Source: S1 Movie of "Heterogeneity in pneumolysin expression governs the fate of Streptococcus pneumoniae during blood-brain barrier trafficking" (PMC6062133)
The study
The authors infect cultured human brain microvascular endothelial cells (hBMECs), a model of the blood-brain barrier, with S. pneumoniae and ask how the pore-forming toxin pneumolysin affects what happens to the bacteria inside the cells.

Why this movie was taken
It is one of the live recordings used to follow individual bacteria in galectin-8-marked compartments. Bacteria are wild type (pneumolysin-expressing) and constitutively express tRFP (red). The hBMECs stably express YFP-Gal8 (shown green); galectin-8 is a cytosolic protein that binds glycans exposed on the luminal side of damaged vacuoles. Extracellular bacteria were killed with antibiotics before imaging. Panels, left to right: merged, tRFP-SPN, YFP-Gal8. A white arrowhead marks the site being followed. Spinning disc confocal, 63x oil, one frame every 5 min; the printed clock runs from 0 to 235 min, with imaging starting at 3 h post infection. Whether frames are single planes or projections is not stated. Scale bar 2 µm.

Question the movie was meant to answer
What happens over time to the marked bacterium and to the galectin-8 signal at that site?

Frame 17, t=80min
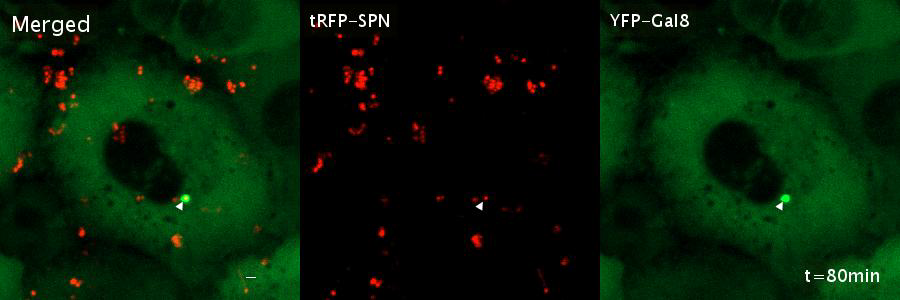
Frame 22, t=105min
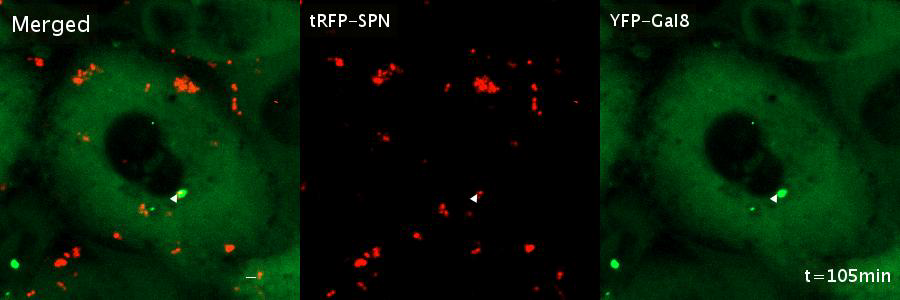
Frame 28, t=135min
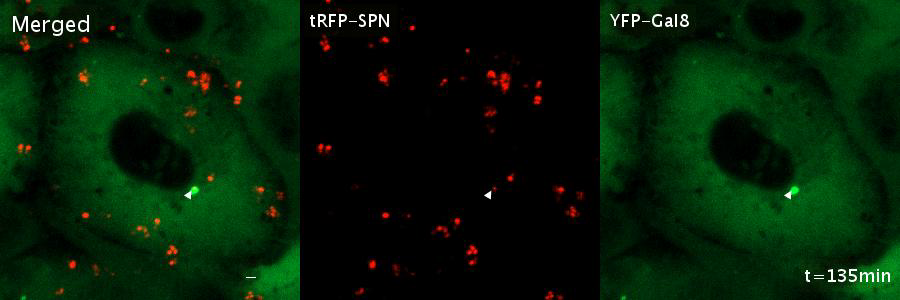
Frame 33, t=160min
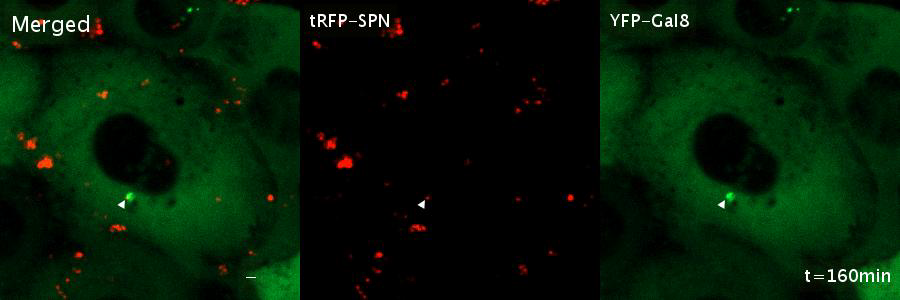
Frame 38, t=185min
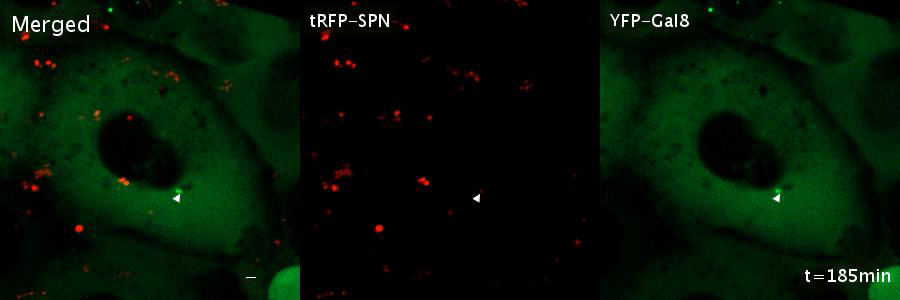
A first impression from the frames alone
An uncoated tRFP spot moves gradually away from the coated compartment just as the core dims: possible release of one member of a pair. Frames: at 110 min a small tRFP spot touches the nuclear side of the coat. From 120 to 150 min an uncoated spot of similar size recurs on one side of the coat, and its distance grows unevenly from about 4 µm to about 10 µm (rough scale-bar estimates). The core drops by about a third from about 115 min, in the same period. The notes rejected escape because a core remained, but pneumococci are often diplococci (established), so one member could leave while the other stays. Inference: split fate inside one damaged vacuole, one cell freed without galectin-8 and one retained and degraded. The rival is an unrelated bacterium lingering nearby, since an uncoated spot was already close at 80-100 min and many bacteria drift.

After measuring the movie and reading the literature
Drifting neighbour bacterium mistaken for an escaping twin
In one movie of one cell, a red bacterium beside a galectin-8-marked one is found farther away as the marked one dims, but it is brighter than what the marked one lost in 9 of 9 frames, so it is best read as an unrelated neighbour.

The question was whether a pneumococcal pair inside one galectin-8-coated vacuole split, one member leaving uncoated while the other stayed and faded. The decisive tests, depth, an inside/outside stain and frames faster than 5 min, cannot be run on this file. What follows concerns one site in one cell.

Seen: the geometry in the note is largely right. In 9 of 9 frames from 115 to 155 min a red spot without galectin-8 lies to the upper right of the coat. Its distance goes from 3.3 to 9.8 µm, then 6.8 µm, with a reversal at 135 min. The coated bacterium loses about a third of its red signal (3450 to 2333), a step the authors already plot near 120-125 min (Fig 3C).

The interpretation fails the test that could be run. A departing member should carry about what the core lost. The spot exceeds that loss in 9 of 9 frames and exceeds the whole undimmed core in 6 of 9, whatever the aperture or panel. It brightens 3.3-fold between 125 and 130 min, while the core never changes more than 1.49-fold per step in frames 6-37. Two bacteria joined into one track, or a focus change, would explain this (inference). At 115 min two spots are equally near, so the lobe seen at 110 min has no unique successor. An uncoated neighbour sat on the other side at 80-105 min with the core undimmed. Close neighbours occur in 14 of 48 frames, no more than at random perinuclear points (19.5 expected). A later, larger core drop at 185 min has no uncoated spot within 6.9 µm.

Against my reading: the outward trend with constant direction is found at only 2.4-7.4% of random points, before allowing for post hoc choice. The core is elongated at 95-110 min and rounder at 115 min, with faint side lobes at 105 and 110 min, though elongation returns afterwards and the arrowhead clips it. The spot's first three values do not exceed the undimmed core.

In S2, the only comparable movie (0 of 1), the bacterium stays where its coat was, at roughly conserved brightness, and nothing splits off.

The best reading is chance passage of unrelated bacteria beside one that fades in place, the fate the authors report for this movie. Whether the passers-by are inside the cell, and why the core fades, is untested. Five searches found no split-pair event, but without a sound case here nothing is left as new.

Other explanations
(1) One member of a pair released, the other retained: about 3%. FOR: lobe at 110 min, elongation at 95-110 min, drop from 115 min, outward trend. AGAINST: 9 of 9 frames fail conservation, two equally near successors, earlier neighbours, later core drop without a departing spot. Needed but impossible here: z-depth, inside/outside stain, faster frames, raw data.
(2) Different bacteria joined into one apparent track (a form of the best explanation). FOR: 3.3-fold brightness jump at 125-130 min, while the core never changes more than 1.49-fold between frames 6 and 37; under loose linking, 80 of 505 starting spots (16%) and 3 of 12 at frame 24 give an equally long track. AGAINST: constant direction. A focus change of one bacterium would also give the jump.
(3) Core dimming from focus or bleaching rather than degradation: not excluded for single steps. Median intensity of other spots falls only from 5502 to 4815 over the movie while the core falls about 5-fold, against general bleaching. 3-fold core swings in frames 1-5 look like centring errors, since the core looks normal there by eye.
(4) Compression, saturation or arrowhead artefact: not for the spot's existence (red and merged panels agree), but it limits core shape and photometry.

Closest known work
Nearest: PMC6062133 (source, opened in passages): same movie; fading in the vacuole and, in other cells, escape after Gal8 collapse. Only a split fate within one vacuole would be new, and this is not supported.
PMC10844605 (opened in passages): Shigella, galectin-3-marked vacuole remnants carried off along microtubules; there the coat moves away, with no retained partner.
PMC8629118 (opened in passages): naked and Gal8-fragment-bearing Salmonella; EM, other organism, no live splitting.
PMC6957511 (opened in passages): pneumococcal LC3/galectin vacuoles in MEFs, cytosolic entry mentioned; no split pair in the passages read.
PMC5632677 (abstract only): cytosolic and vacuolar Salmonella coexist in one host cell.
Five searches found no report of one diplococcus member released without coat; weak evidence of absence.

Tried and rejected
First red-panel crop and first arrow detection were misplaced or caught the clock; discarded. Core photometry in a check masked bright core pixels; redone with an arrow-only mask and with local background, four apertures and two panels. Gaussian fits were not run; pixel printouts showed compression blocks and mask gaps. Core shape was withdrawn as evidence for a single coccus: it cuts both ways. Detection checks: core found in 17 of 17 frames 16-32; in S2 the marked bacterium is followed through coat collapse (2965, 2596, 2381, 2936 at 50-65 min, Gal8 peak 233 to 85). Not pursued: the marked compartment appears about 12 µm away between 155 and 160 min and is back by 185 min.

